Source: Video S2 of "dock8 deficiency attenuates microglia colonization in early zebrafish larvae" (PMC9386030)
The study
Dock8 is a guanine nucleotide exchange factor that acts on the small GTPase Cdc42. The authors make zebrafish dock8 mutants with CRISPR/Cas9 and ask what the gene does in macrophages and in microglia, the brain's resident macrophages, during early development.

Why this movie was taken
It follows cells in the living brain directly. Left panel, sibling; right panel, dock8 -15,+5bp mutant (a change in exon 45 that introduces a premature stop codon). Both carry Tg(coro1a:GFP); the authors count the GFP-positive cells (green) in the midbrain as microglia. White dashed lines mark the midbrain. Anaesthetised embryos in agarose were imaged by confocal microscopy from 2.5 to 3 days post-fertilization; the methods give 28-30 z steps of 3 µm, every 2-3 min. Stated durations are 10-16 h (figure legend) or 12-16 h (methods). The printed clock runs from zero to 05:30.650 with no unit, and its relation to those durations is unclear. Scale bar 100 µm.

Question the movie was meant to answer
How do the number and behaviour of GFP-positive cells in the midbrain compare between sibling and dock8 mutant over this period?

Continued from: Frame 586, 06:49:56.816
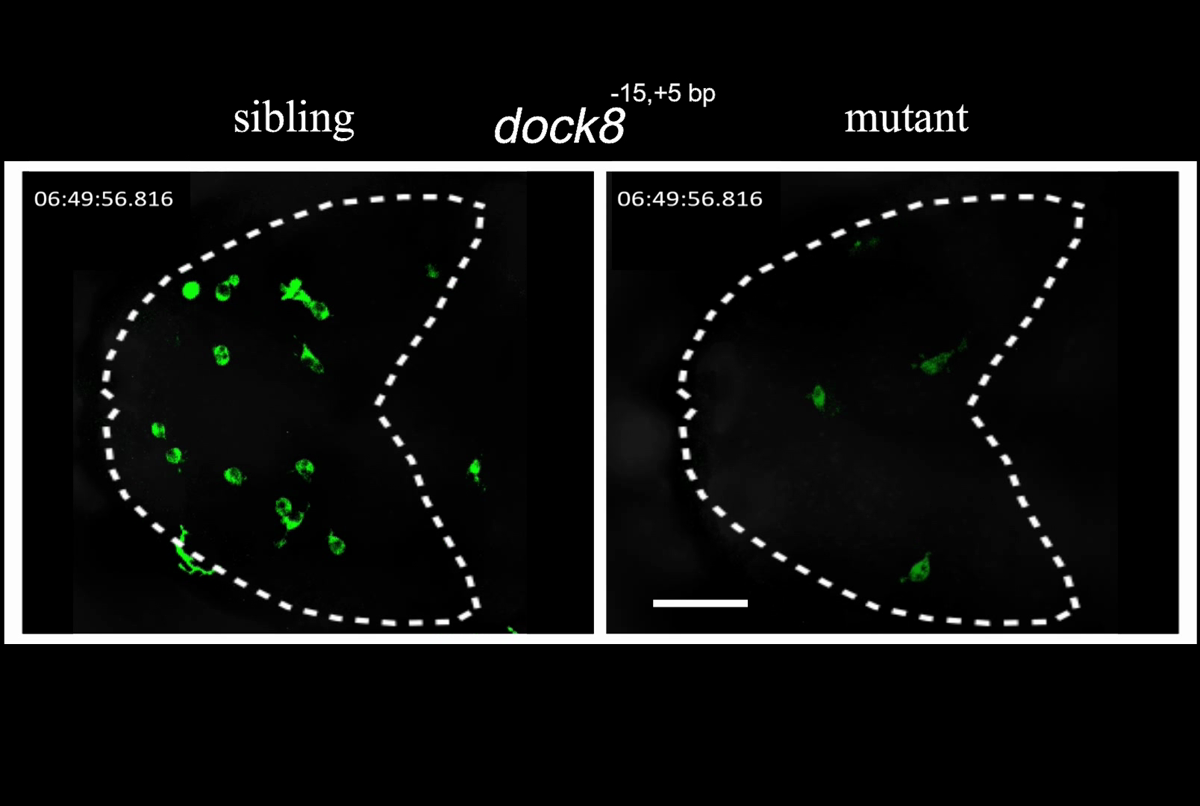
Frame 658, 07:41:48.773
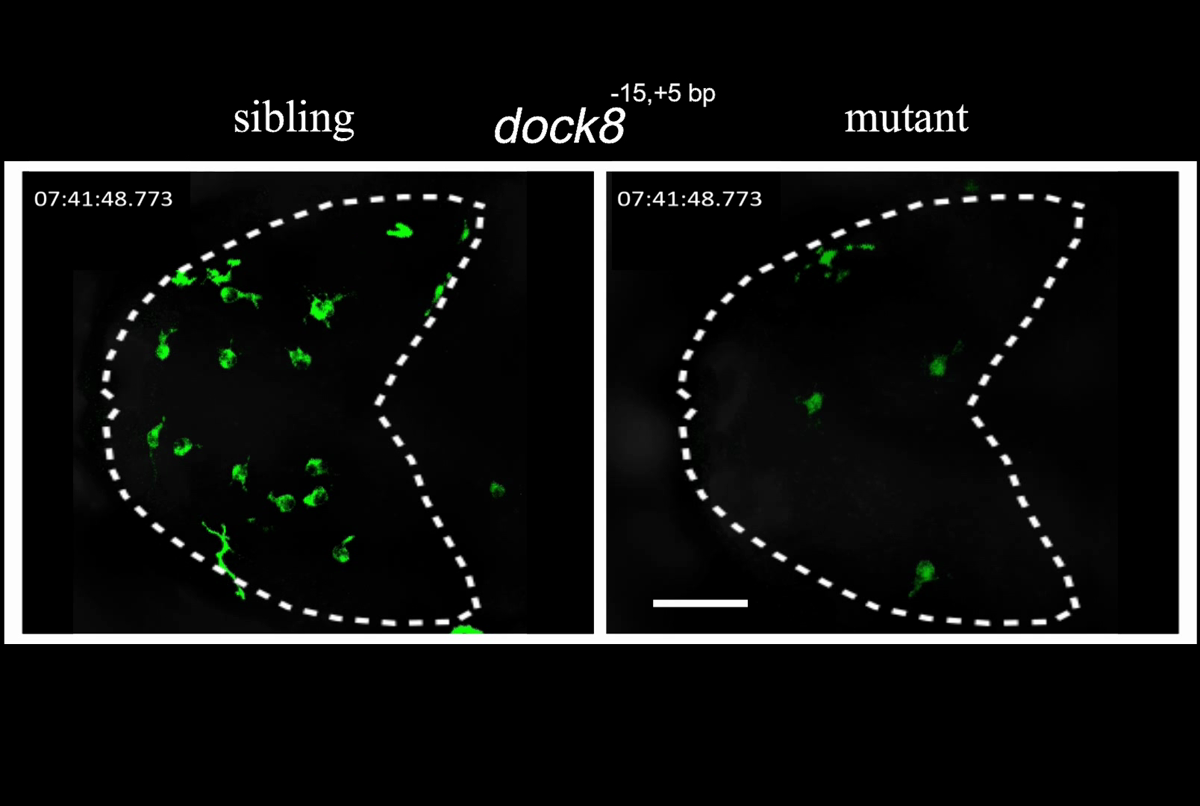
Sibling macrophages hold at roughly thirteen inside, excluding brief visitors, with turnover at the edges. One new cell emerges from faint, branched signal near the anterolateral residents and stays, while the round cell just inside that margin spreads back onto it, so its entry was not stable. The branched cell on the opposite margin slowly pushes a long process some 45 µm inward, straddling the boundary, as if probing before entry. The bright irregular arrival and its neighbour merge into one outline containing GFP-free spaces; overlap, contact or engulfment could explain this. A touching pair separates. Bright, compact posterior cells come and go between successive views. Because coro1a also marks neutrophils, these could be neutrophils or macrophages in overlying tissue.

The mutant keeps three residents. Its posterior deep cell nearly vanishes and returns again, favouring depth change. Bright visitors beside the deep cells and near the posterior border disappear quickly, but signal at one lateral margin brightens into branched pieces just inside, possibly a fourth cell entering.

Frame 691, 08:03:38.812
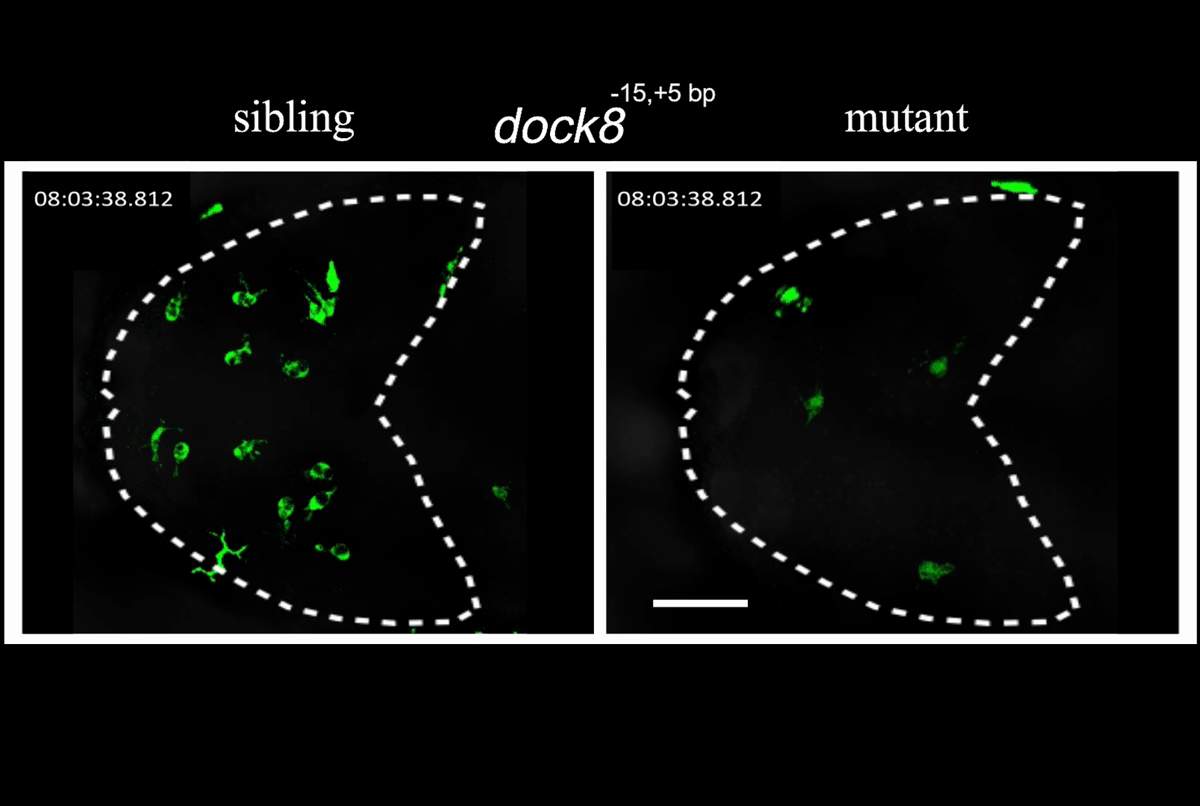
Sibling macrophages hold near thirteen inside while unsettled edge cells leave. Both bright cells at the anterolateral margin disappear from it, one probably becoming the signal just outside, and the nearest resident crawls some 40 µm laterally, then stops. The merged cell opens into two elongated bodies, so contact or overlap now fits better than engulfment. A hole-free, compact cell appears to skirt the lateral margin, then dart about 50 µm inward to touch them within about five minutes. If it is one cell, it far outpaces the residents and could be a neutrophil or an overlying macrophage. A central resident extends a bulbous protrusion, then shifts about 25 µm toward it, as an actin-led crawler would.

The mutant gains a fourth cell: the marginal signal stretches, gathers and moves nearly 60 µm anteromedially, ending bright and lumpy, with small pieces that may be processes or debris. Entry thus remains possible without functional Dock8. The other three barely travel, and another bright cell slides posteriorly along the outside of the same lateral margin without entering.

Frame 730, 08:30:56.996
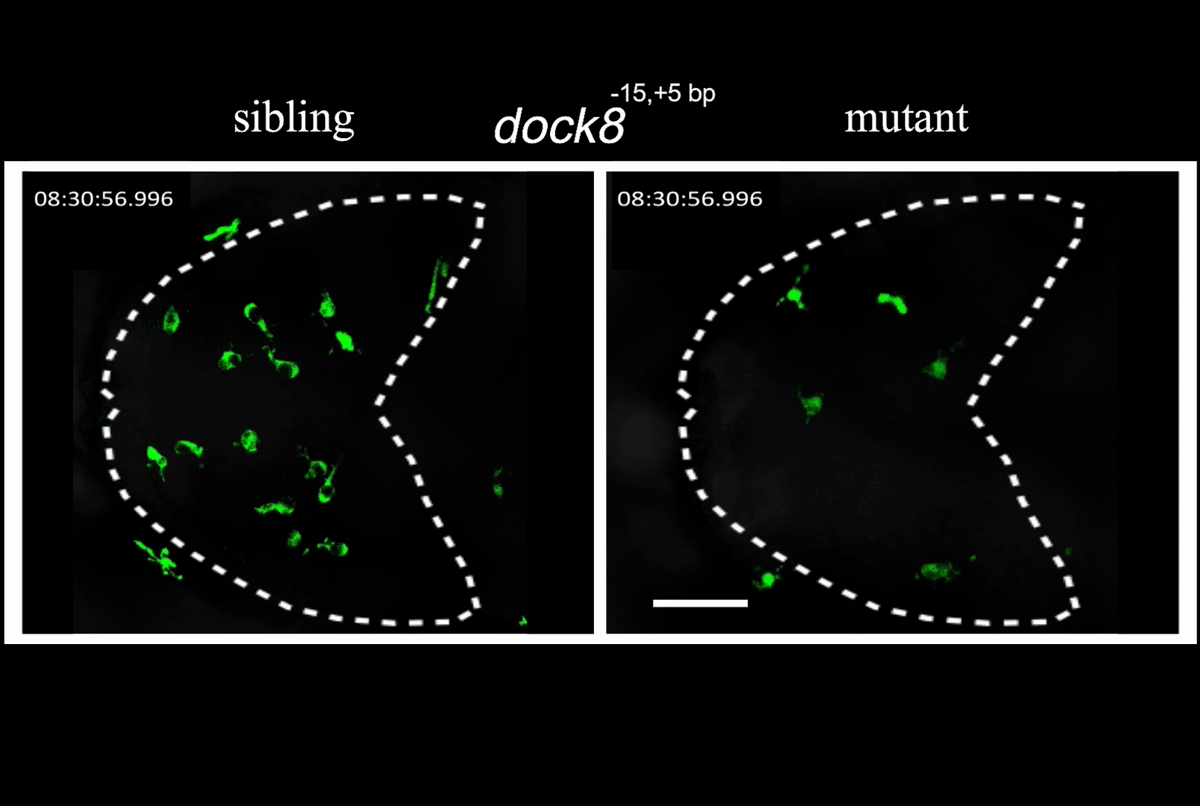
Sibling macrophages keep sampling their surroundings locally while the count inside edges up to about fourteen. Two anterolateral neighbours extend processes toward each other until they almost touch, and the merged pair resolves into two separate cells, which argues further against engulfment and supplies part of the higher count. The fast visitor leaves them for the posterior midline border some 60 µm away, turns back and vanishes; at the end a bright, hole-free shape lies over the smaller member of the pair. A compact cell resolves posterolaterally from dim signal beside a neighbour's long process. It probably came from another depth, since neither cell rounds up to divide. Entry fails for the branched edge cell: it withdraws its inward process, flattens along the margin and slides anteriorly outside.

The mutant keeps four residents. Its newest breaks into pieces and regathers with fine processes, suggesting remodelling rather than fragmentation, and a deep cell briefly extends long, thin processes. A bright, hole-free cell enters at the posterolateral corner, skirts the posterior border, crosses beside a deep resident and turns anterolaterally, covering about 270 µm in some 20 minutes. Like the sibling's visitor, it may be a neutrophil or overlying macrophage, so I would not count it as a colonist. Another cell reaches the opposite margin.

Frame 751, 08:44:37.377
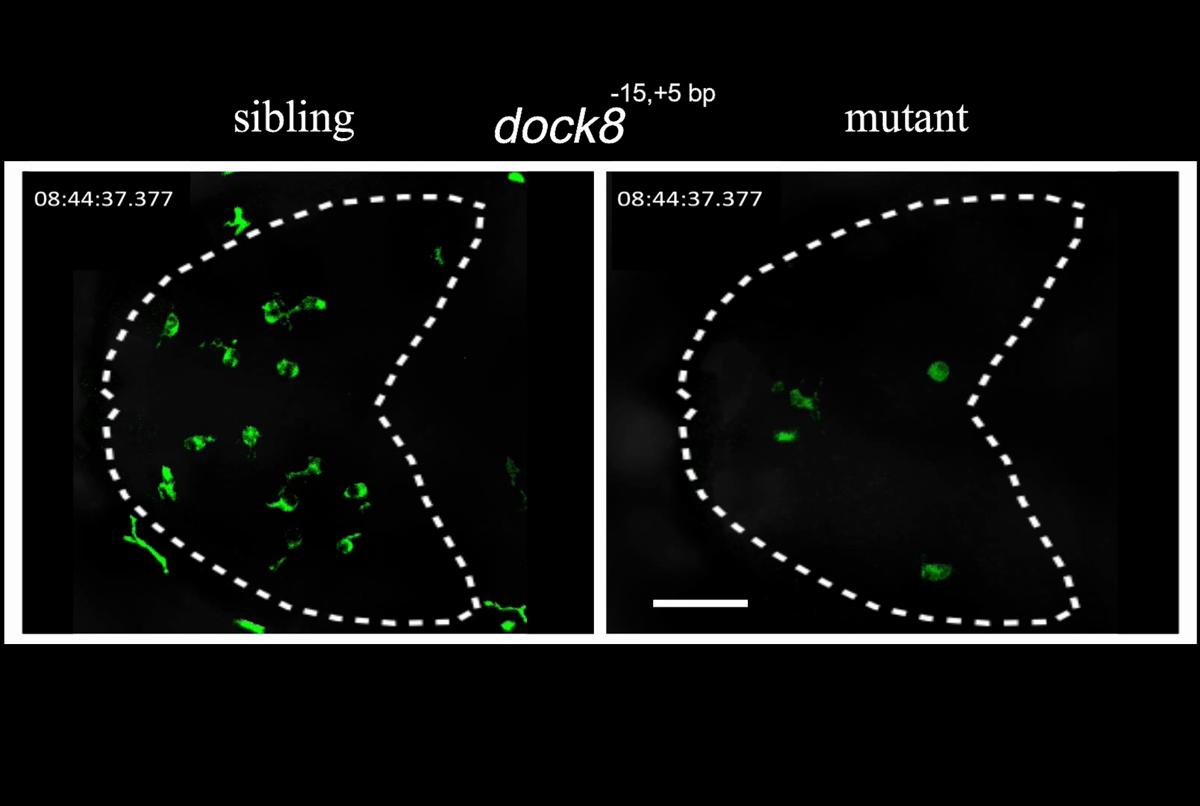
Both midbrains lose a cell from view, but the sibling still holds about thirteen and the mutant falls back to three. In the sibling, the bright, hole-free cell lying over the smaller member of the pair runs to the posterior midline border and vanishes there, while the smaller member itself dims in place, probably changing depth. Residents otherwise reorganise locally: two anterior lateral neighbours converge and end up linked by a thin process, and an anterior cell stretches a long process before shifting some 30 µm posterolaterally. Shared targets or contact-mediated sampling could explain the pairing. Cells gather outside the margin without entering.

In the mutant, the fourth cell moves back toward the margin and disappears, so its entry did not become lasting residence. The fast visitor covers about 190 µm, overlaps a deep resident, then appears to emerge beyond it, smaller and dimmer. It keeps its speed without functional Dock8 if it belongs to this tissue. The posterior deep resident withdraws its processes and rounds into a smooth disc; pausing, early division or stress are all possible, and no division is seen.

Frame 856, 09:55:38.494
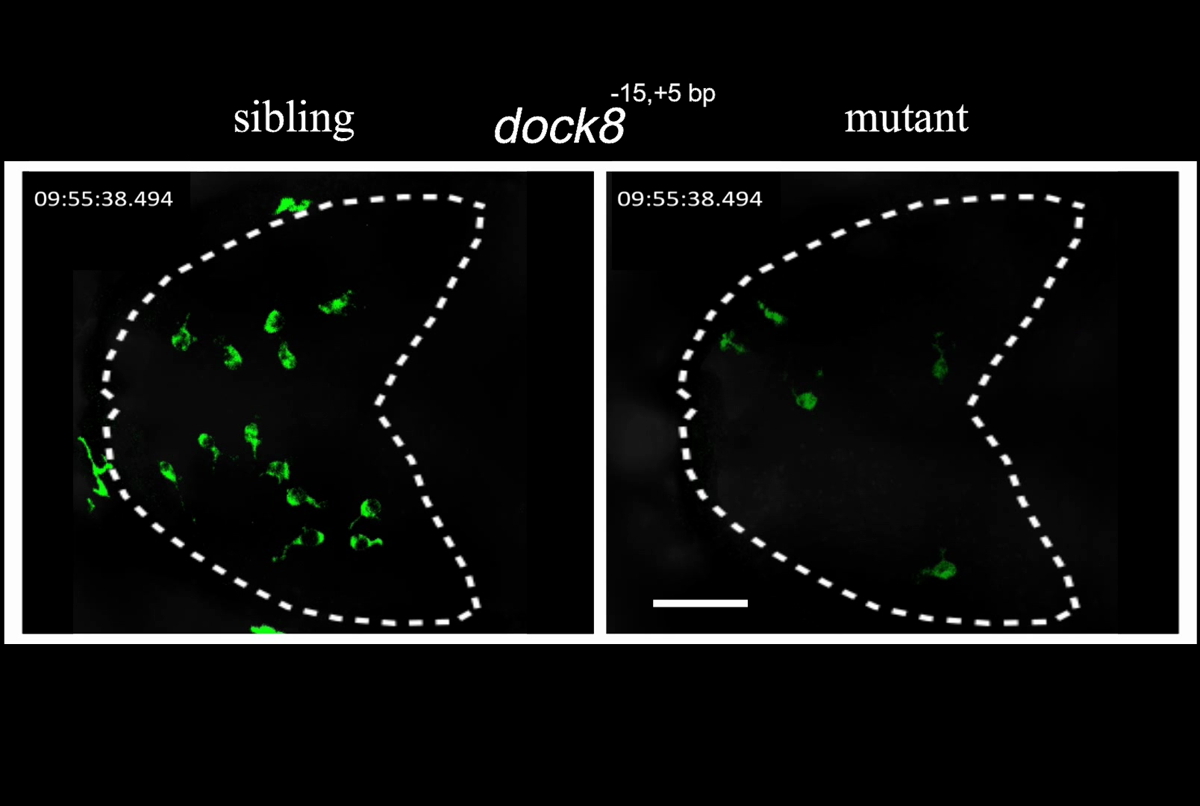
Sibling macrophages have become a stable resident population that mostly samples locally: the same thirteen or so cells can be matched across the interval. One anterolateral cell drops its process link to a lateral neighbour, connects to a medial one, then separates, so contacts are exchanged rather than fixed. A cell near the midline extends a process tipped by a small ring, probably a phagocytic cup closing on debris, then retracts it. Several posterolateral residents line up closely and spread again. Bright, compact, hole-free cells pass through and vanish, one near the midline and one laterally, adding no lasting residents.

In the mutant, the fast visitor stays some 25 minutes more: it loops anteriorly around a deep resident, turns back laterally and disappears, after another 220 µm or so, without settling. The three residents remain, and two branched signals appear just inside the anterolateral margin, first as faint pieces. They may be new entrants or cells rising in depth, making up to five, though earlier arrivals did not stay. The cell that had rounded into a disc re-extends a long process without dividing, so that rounding was reversible and not early division or lasting stress.

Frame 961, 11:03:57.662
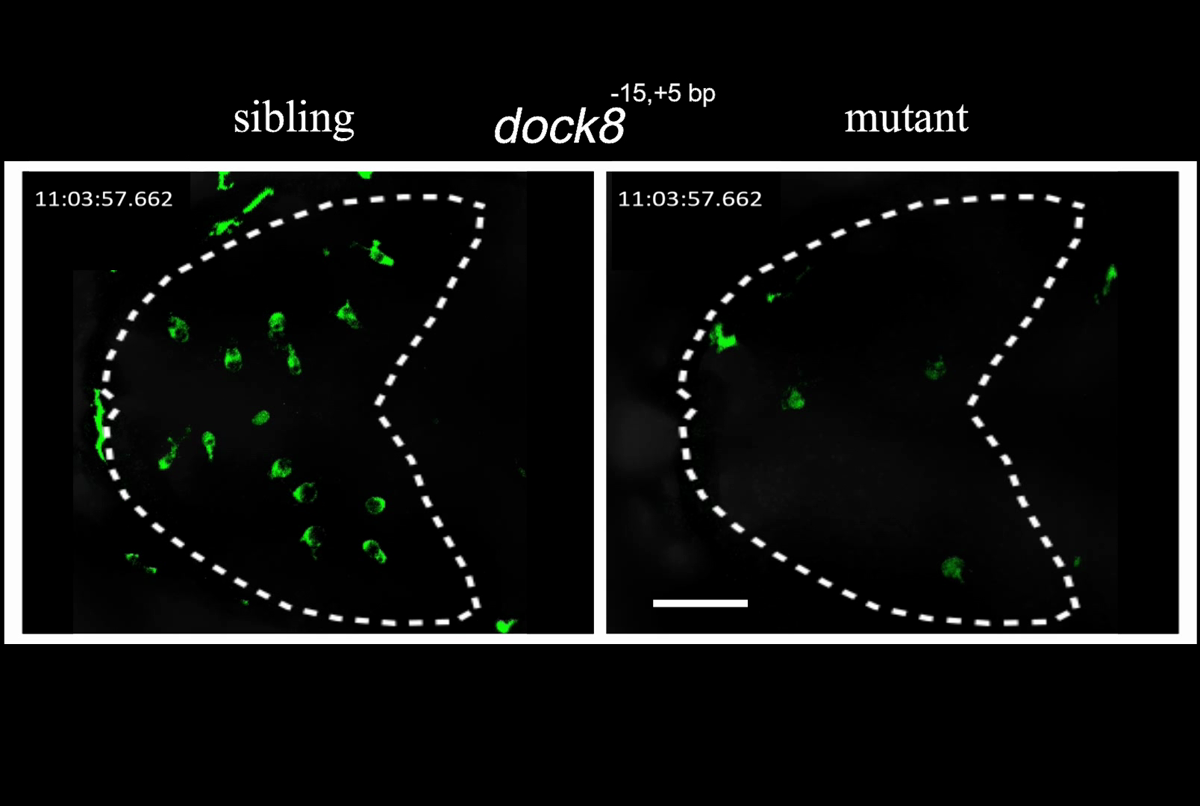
Sibling residents now hold territory and mainly rearrange their internal spaces and processes. All thirteen can be matched, although the midline cell moves medially, almost disappears and returns compact, probably through depth change. Several round up around large GFP-free spaces, leaving thin rims or crescents, then extend processes again, fitting ongoing phagosome handling. A bright, hole-free cell runs from near the midline past several residents, out laterally and back, then vanishes. It covers about 300 µm in under half an hour, so its contacts with residents last only minutes, as those of a roving neutrophil or overlying macrophage might. One posterolateral bright cell lingers and ends with a trailing process, so it is a possible fourteenth colonist. The anterior edge cell flattens along the margin without entering.

The mutant keeps only its three residents. The two anterolateral signals break into faint pieces, failing to become stable additions, before a bright cell shows up just inside that margin. Another compact cell slides along the posterior border, crosses it near the midline and then disappears. The residents end compact and dim, and the posterior one rounds again without dividing. Mutant cells still reach and cross the border, so the lasting deficit again suggests poor establishment.

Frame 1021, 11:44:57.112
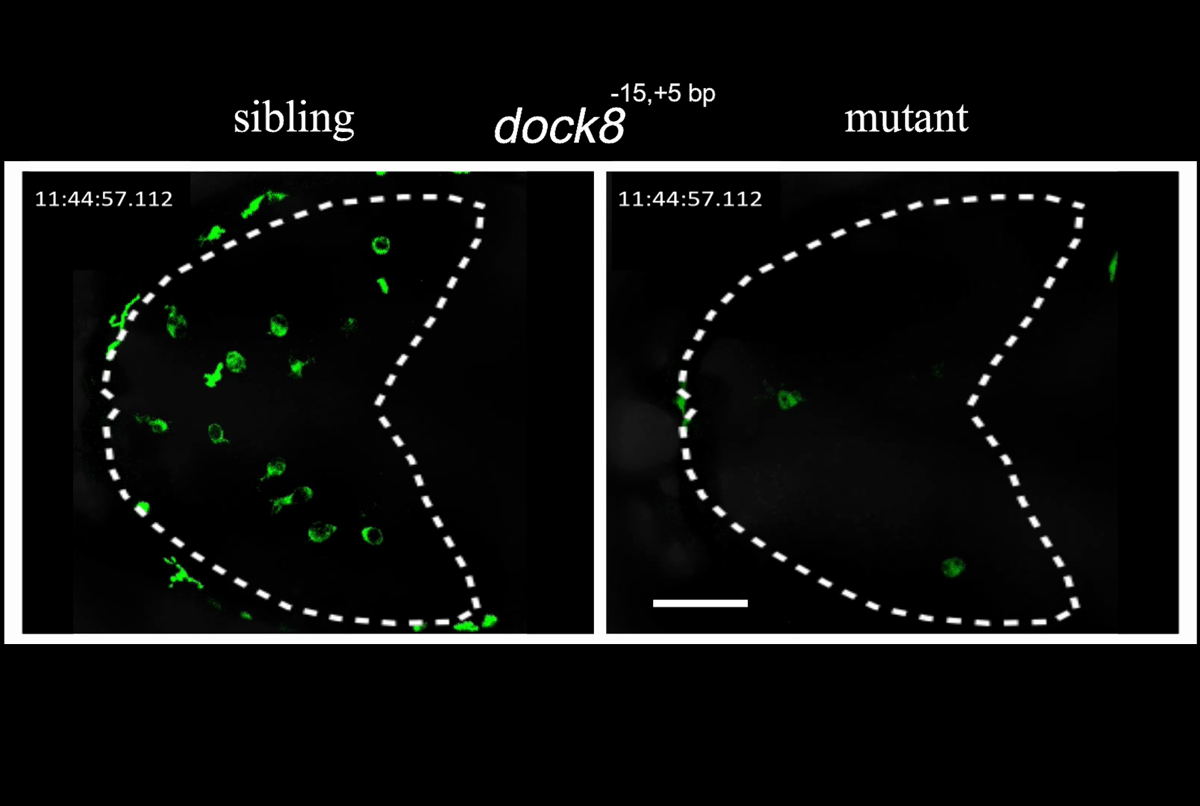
Sibling macrophages stay established, but the visible count dips to about twelve. The midline cell crawls toward two neighbours and disappears, and one of the posterolateral pair fades, probably through depth change. The bright posterolateral cell I called a possible fourteenth colonist stays, and it rounds up around a large GFP-free space, as if settling in and handling engulfed material. A bright, hole-free cell instead presses against one resident, then another, and ends beside a third nearer the midline. If it is one cell, it roves like a neutrophil or overlying macrophage, so I do not count it. The anterior edge cell slides laterally, remaining at the border.

In the mutant, the bright anterolateral cell stretches, returns to the margin and slides about 80 µm toward the anterior midline, another failed establishment. One deep resident fades almost completely, leaving two clear; it has recovered from similar dimming before, so death cannot be inferred. The lateral resident remains compact, while the anterior one still extends fine processes.

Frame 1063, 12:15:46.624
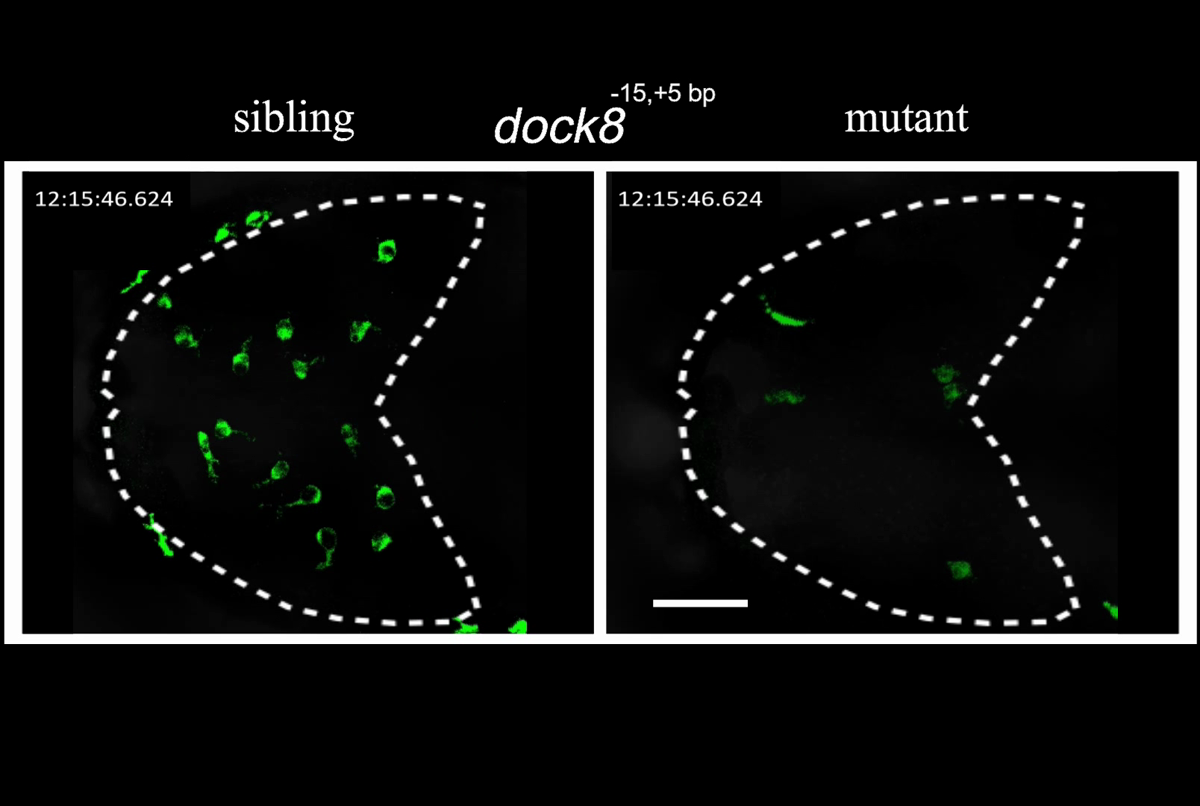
Sibling macrophages remain established, with about fourteen now inside, plus a compact signal at the anterolateral margin. The rise is not clear recruitment: several cells near the posterior midline border and posterolaterally reappear or brighten almost together, some after dimming, so a shift in imaged depth probably explains both this rise and the earlier dip. Residents keep rounded GFP-free spaces while extending processes. One anterior cell stretches to about 50 µm, as an actin-led searcher would. The bright, hole-free cell leaves its resident neighbour and vanishes, while a branched lateral edge cell moves onto the margin.

In the mutant, the faded deep resident returns, again arguing against death, now with a second lobe or touching cell; I see no division. A bright, elongated cell crosses the lateral margin, travels about 110 µm inward and disappears, probably a roving leukocyte. Another elongated cell appears anterolaterally and stays. Up to five cells are therefore inside, but the newcomers have yet to prove lasting.

